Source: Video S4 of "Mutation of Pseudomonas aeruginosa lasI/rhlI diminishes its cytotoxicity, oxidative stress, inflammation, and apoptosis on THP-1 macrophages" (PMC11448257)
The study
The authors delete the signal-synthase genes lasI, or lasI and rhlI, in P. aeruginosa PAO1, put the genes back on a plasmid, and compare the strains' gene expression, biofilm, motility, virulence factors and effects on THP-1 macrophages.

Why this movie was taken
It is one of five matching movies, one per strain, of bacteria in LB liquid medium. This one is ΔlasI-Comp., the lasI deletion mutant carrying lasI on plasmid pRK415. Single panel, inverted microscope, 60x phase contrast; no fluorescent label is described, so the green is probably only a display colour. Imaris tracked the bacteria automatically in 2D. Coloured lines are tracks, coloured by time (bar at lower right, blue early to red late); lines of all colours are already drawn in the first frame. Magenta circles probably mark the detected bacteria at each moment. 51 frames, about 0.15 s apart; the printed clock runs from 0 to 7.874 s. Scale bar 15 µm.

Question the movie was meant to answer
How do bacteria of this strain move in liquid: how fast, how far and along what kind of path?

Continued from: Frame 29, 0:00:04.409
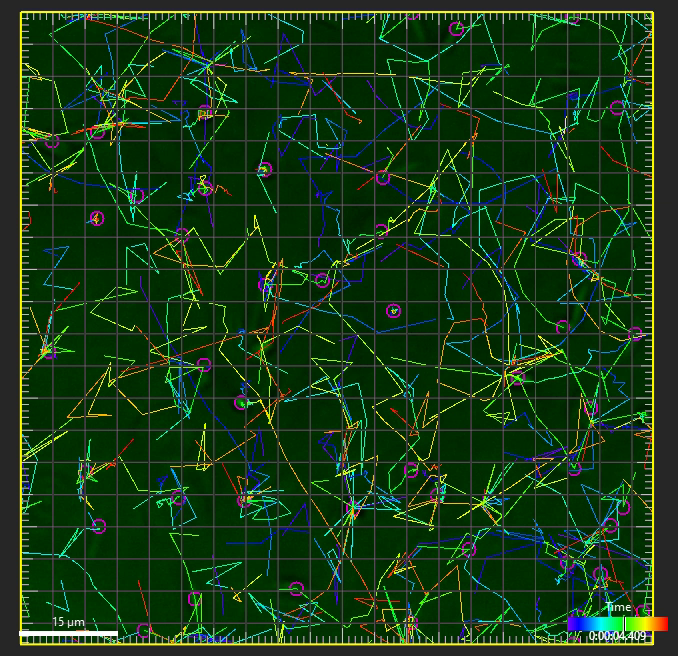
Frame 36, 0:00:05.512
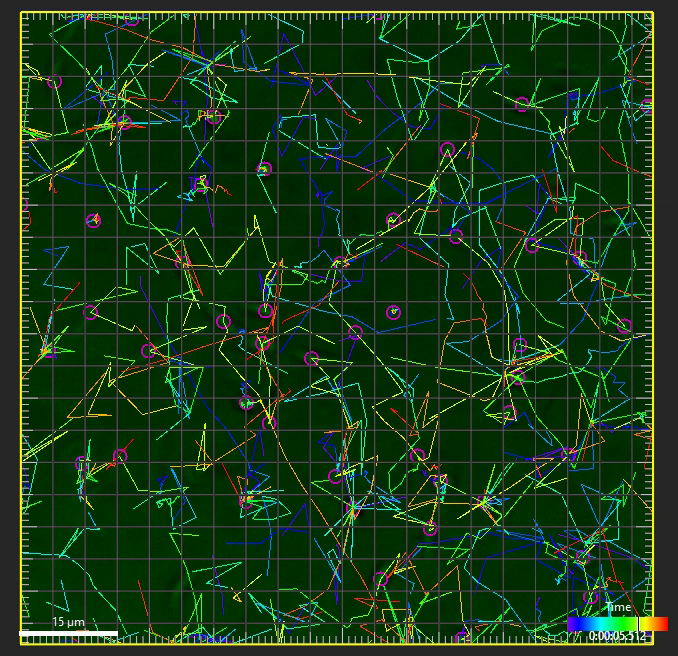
Steady flagellar thrust now produces one of the clearest long runs so far. One cell crosses the middle of the field in three nearly aligned steps of about 6-8 µm, covering roughly 20 µm in 0.47 s (about 40 µm/s), with a blurred body stretched along its path. Its motor probably kept one rotation direction; similar step lengths make chance linking less likely.

Just above centre, the two slow neighbours shift together, about 2 and 4 µm in the same general direction, mostly within 0.3 s, then nearly stop. Independent weak swimming fits this shared start and stop less well than a brief local drift, perhaps stirred by a blurred swimmer visible nearby.

Left of centre, a newly marked cell stays within about 1 µm for 0.47 s where an unmarked rod had already appeared. It may have just been caught at the surface, or been there undetected. The haloed cell above and left of centre also stays within about 1 µm, as an attached cell would.

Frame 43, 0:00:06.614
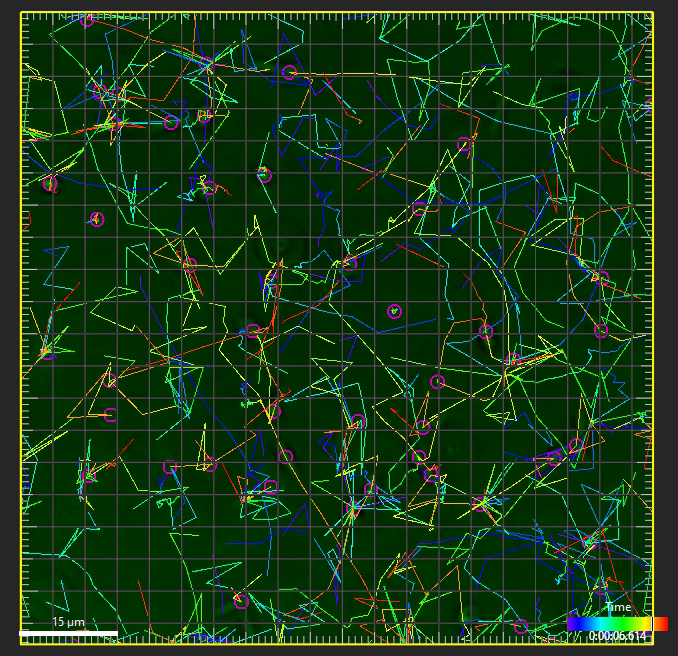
Steady flagellar thrust gives another long run, straighter than the 40 µm curve that ended near 1.889 s. In the upper field, one cell covers about 27 µm in 0.8 s (roughly 35 µm/s), with nearly equal progress and hardly any turn, so its motor probably kept one rotation direction throughout. Just right of centre, another swims about 17 µm in three aligned steps (33-39 µm/s).

A third cell, farther right, bends about 45° the same way over three steps while slowing from about 38 to 22 µm/s. Growing surface drag could both curve and slow it; tilting out of plane could explain the slowing alone. Nearby, a late-detected cell keeps about 12 µm/s for 0.3 s on one heading, strengthening the case for genuinely slow swimmers.

Just above centre, the two slow neighbours pause, then shift about 4.5 and 2.3 µm toward the same side. Local drift still fits, but their different starts and distances leave weak swimming possible.

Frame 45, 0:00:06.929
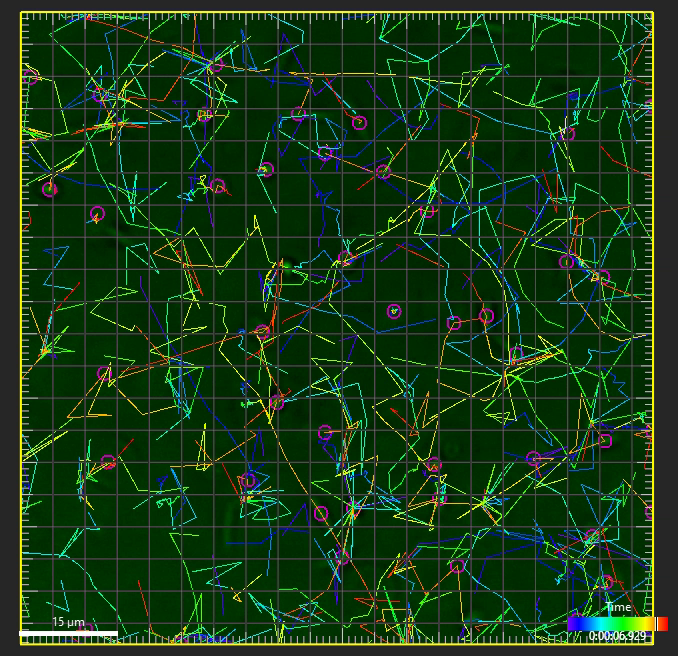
Steady flagellar thrust extends the long upper-field run by nearly 5 µm, to about 32 µm in roughly 0.95 s, so one motor direction probably still holds. The next marker lies on a knot where a cell was already marked, so arrival there cannot be separated from re-detection of that cell. Lower down, another swimmer makes two steps of about 5 µm (32-33 µm/s) on almost the same heading, its blurred body roughly aligned with it.

Right of centre, a cell covers about 6 µm, then 3 µm while veering only slightly; drag or tilt could explain the slowing. Its slow neighbour advances about 1 µm per step on one heading, compatible with weak swimming.

The two slow cells above centre now move 1 µm or less per step in different directions, so this pair shows no shared drift here. Other slow cells lean weakly the same way in the last step, by about 0.6 µm, too little to prove a flow. Nearby, an unmarked cell appears as a compact bright body where diffraction rings were visible before, perhaps a rod swimming end-on through focus.

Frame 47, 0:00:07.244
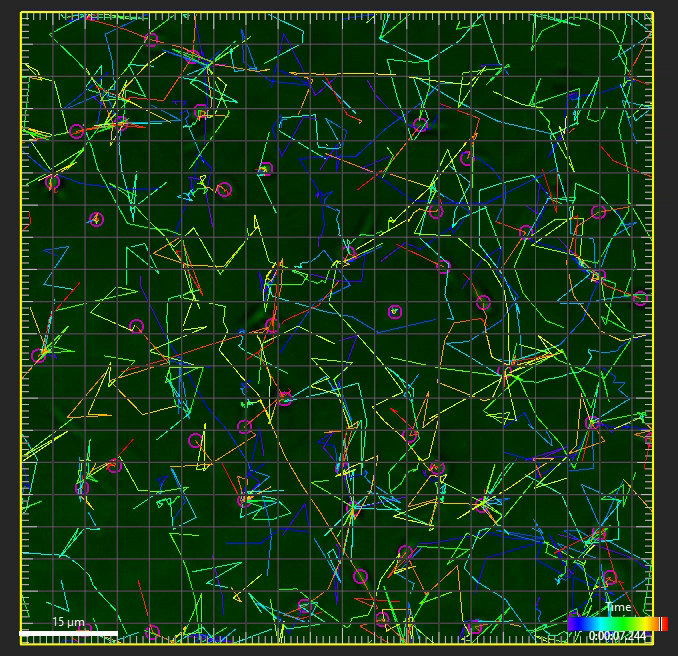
Steady flagellar thrust probably carries the long upper-field runner beyond the knot where I could not follow it. A cell leaves that spot in two steps of just over 5 µm (about 34 µm/s), veering only moderately from the incoming heading. If it is the same cell, its motor held one direction for nearly 50 µm over about 1.4 s, although a second swimmer could have taken over at the knot. The lower swimmer adds two aligned steps of 5.5-6 µm, making a nearly straight run of about 22 µm in 0.63 s.

Slow propulsion gains support right of centre: a rod moves about 1 µm per step on one heading (6-7 µm/s), probably continuing last note's slow neighbour. Brownian jostling becomes less likely, though drag near the glass may slow it.

The compact bright cell above centre gives way to a marker about 4 µm on, then a blurred streak lying along that general path. This fits a rod tipping from end-on and crossing the focal plane, unless different cells are involved.

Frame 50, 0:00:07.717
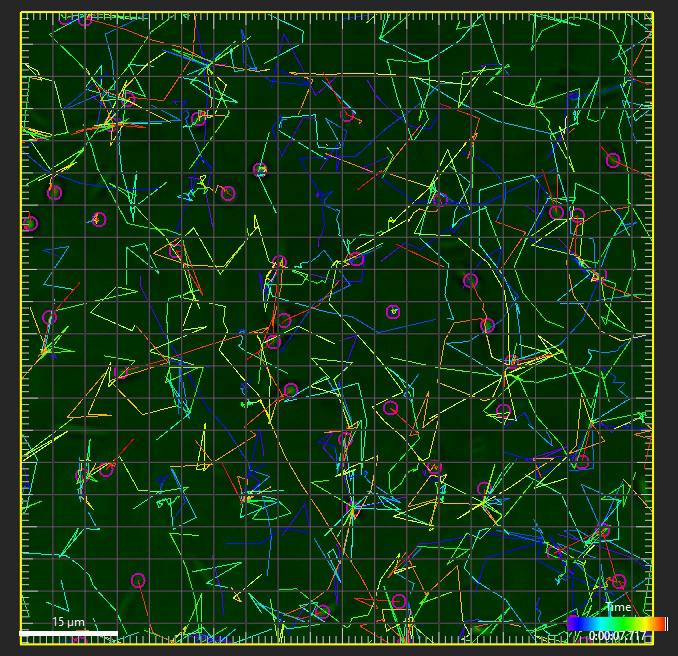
Steady flagellar thrust carries the long upper-field runner two more steps of about 4-5 µm (26-30 µm/s) toward the field edge, veering little. Two markers then lie close ahead, so whether it keeps running or slows is uncertain; the field edge, as well as focus, limits how far a run can be measured. Near the centre, a newly detected swimmer covers about 4.7, then 5.8 µm, bending roughly 25° without slowing, which fits a gradual curve better than a motor pause. Left of centre, another makes two aligned steps of 6-7 µm (40-45 µm/s), although its preceding link, near 70 µm/s, is probably wrong.

Slow propulsion gains further support right of centre: the rod moves nearly 4 µm in 0.47 s (about 8 µm/s) on one heading, while a second cell, first marked behind it, moves roughly the opposite way. That argues against shared drift. The haloed cell above and left of centre still stays within about 1 µm, so the mixture of swimmers and confined cells persists near the end of the recording.

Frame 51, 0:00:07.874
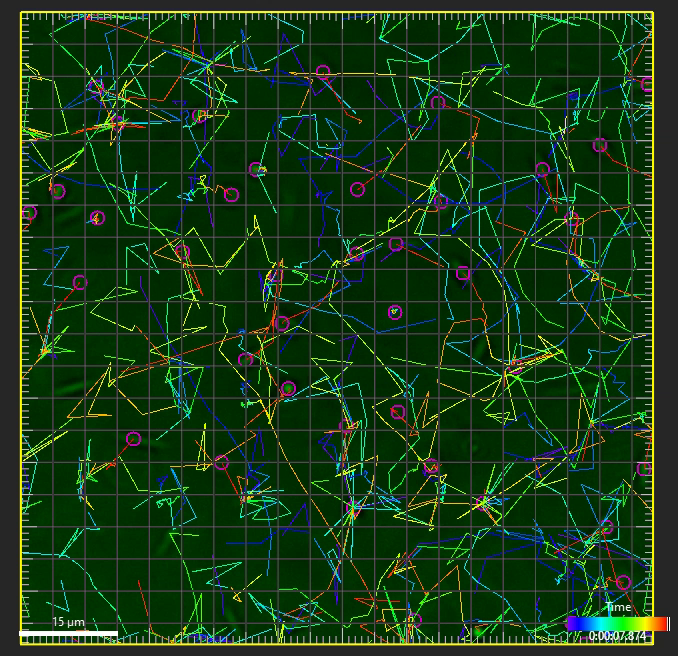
Flagellar thrust and confinement coexist through the last interval. Left of centre, one cell covers about 6 µm (roughly 40 µm/s) toward the upper right and another near the left edge about 7 µm on a similar heading, while two upper-field cells cover about 7 µm (43-47 µm/s) on other headings, so a common flow cannot explain them. Single steps remain open to mislinking.

A cell that had just run toward a spot left of centre now shifts only about 0.5 µm. A motor pause or surface capture would fit, as would a swapped identity. The slow rod right of centre adds about 1.5 µm (9 µm/s) on a similar heading, again favouring weak swimming: it has kept about 8 µm/s for 1.6 s. The haloed cell above and left of centre moves less than 1 µm.

The long upper-field runner has no marker at the edge, probably having left the field. Several track ends gain markers with none one frame earlier, so some long links bridge gaps. The complemented strain clearly swims, at varied speeds; rescue still needs the matching strains.

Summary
P. aeruginosa swims by turning a single polar flagellum with an ion-driven motor. A steady motor direction gives a run, while a switch can redirect the cell. Here lasI, restored on a plasmid, supplies the synthase for a signal that regulates many genes; the movie shows motility, not signalling.

From 0 to 7.874 s the population stayed mixed. Fast cells ran at roughly 25-45 µm/s: one covered about 40 µm in a gentle curve from 0.472 to 1.889 s, another about 20 µm by 5.512 s, and an upper-field cell about 32 µm by 6.929 s, perhaps nearly 50 µm by 7.244 s if it was the same cell. Others curved, turned sharply or nearly retraced their paths, notably by 4.409 s. Slow rods also kept a heading: one near the right edge covered about 13 µm by 3.464 s, and one right of centre kept about 8 µm/s from 6.3 to 7.874 s. A few cells, such as the haloed one above and left of centre, stayed within a micrometre or two, attached or jostled by Brownian motion. I saw no clear population-wide change.

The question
The movie answers partly. Many cells of this strain swim, typically at 25-45 µm/s, with slower cells near 6-15 µm/s and others making no net progress. Followed runs commonly span 10-20 µm, the longest secure one about 40 µm. Paths are straight or gently curved, broken by turns and possible reversals. Frames at 1.102-1.889, 5.512, 6.614 and 6.929 s show runs best; 4.409 s shows turns; 7.717-7.874 s shows slow and confined cells.

Several tight knots, including the isolated one near the centre, are marked at the same places in all five strains' recordings, so they are probably imaging blemishes; counting them inflates the non-moving class. Their markers jump by about 0.2-0.6 µm per step, sometimes more than 1 µm, which sets the position error. Isolated steps above about 50 µm/s and spokes radiating from knots are often probable mislinks, but runs near 50 µm/s may be real, since 55-59 µm/s has been measured in this species [PMC6759568]. Focus loss and field edges cut runs short, and 2D tracking misses depth. In the matching recordings, fast steps have a similar median, about 30-33 µm/s, in all five strains, both mutants included, so no rescue of run speed is evident; one recording per strain cannot decide whether lasI changes how many cells swim.

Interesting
1. Slow, directed swimmers coexist with fast ones. They could have weaker motors, surface drag or uneven plasmid-borne lasI expression, the last being a guess. I am moderately sure slow swimming exists, but not why. Test with 3D tracking away from glass, plus a LasR-responsive reporter and plasmid-retention counts.

2. Some cells stay confined throughout, such as the haloed cell above and left of centre. They could be early surface attachers, held by flagellum or pili, or non-swimmers. I am confident of the confinement of that cell, but not the cause. Test with gentle flow, flagellar staining, focus on the glass, pilus or flagellum mutants, and a cell-free recording to subtract fixed spots.

3. Runs end in both sharp turns (roughly 50-90°) and near-reversals. Direction switches are known in this species; a pause has been proposed but is disputed, and a slowed state with the flagellum wrapped around the body can also turn cells [PMC13584743]. lasI might alter their balance. I have low confidence because 0.15 s sampling invites swapped identities. Test at 50-100 frames per second in sparse cultures, with labelled flagella, across all five strains.

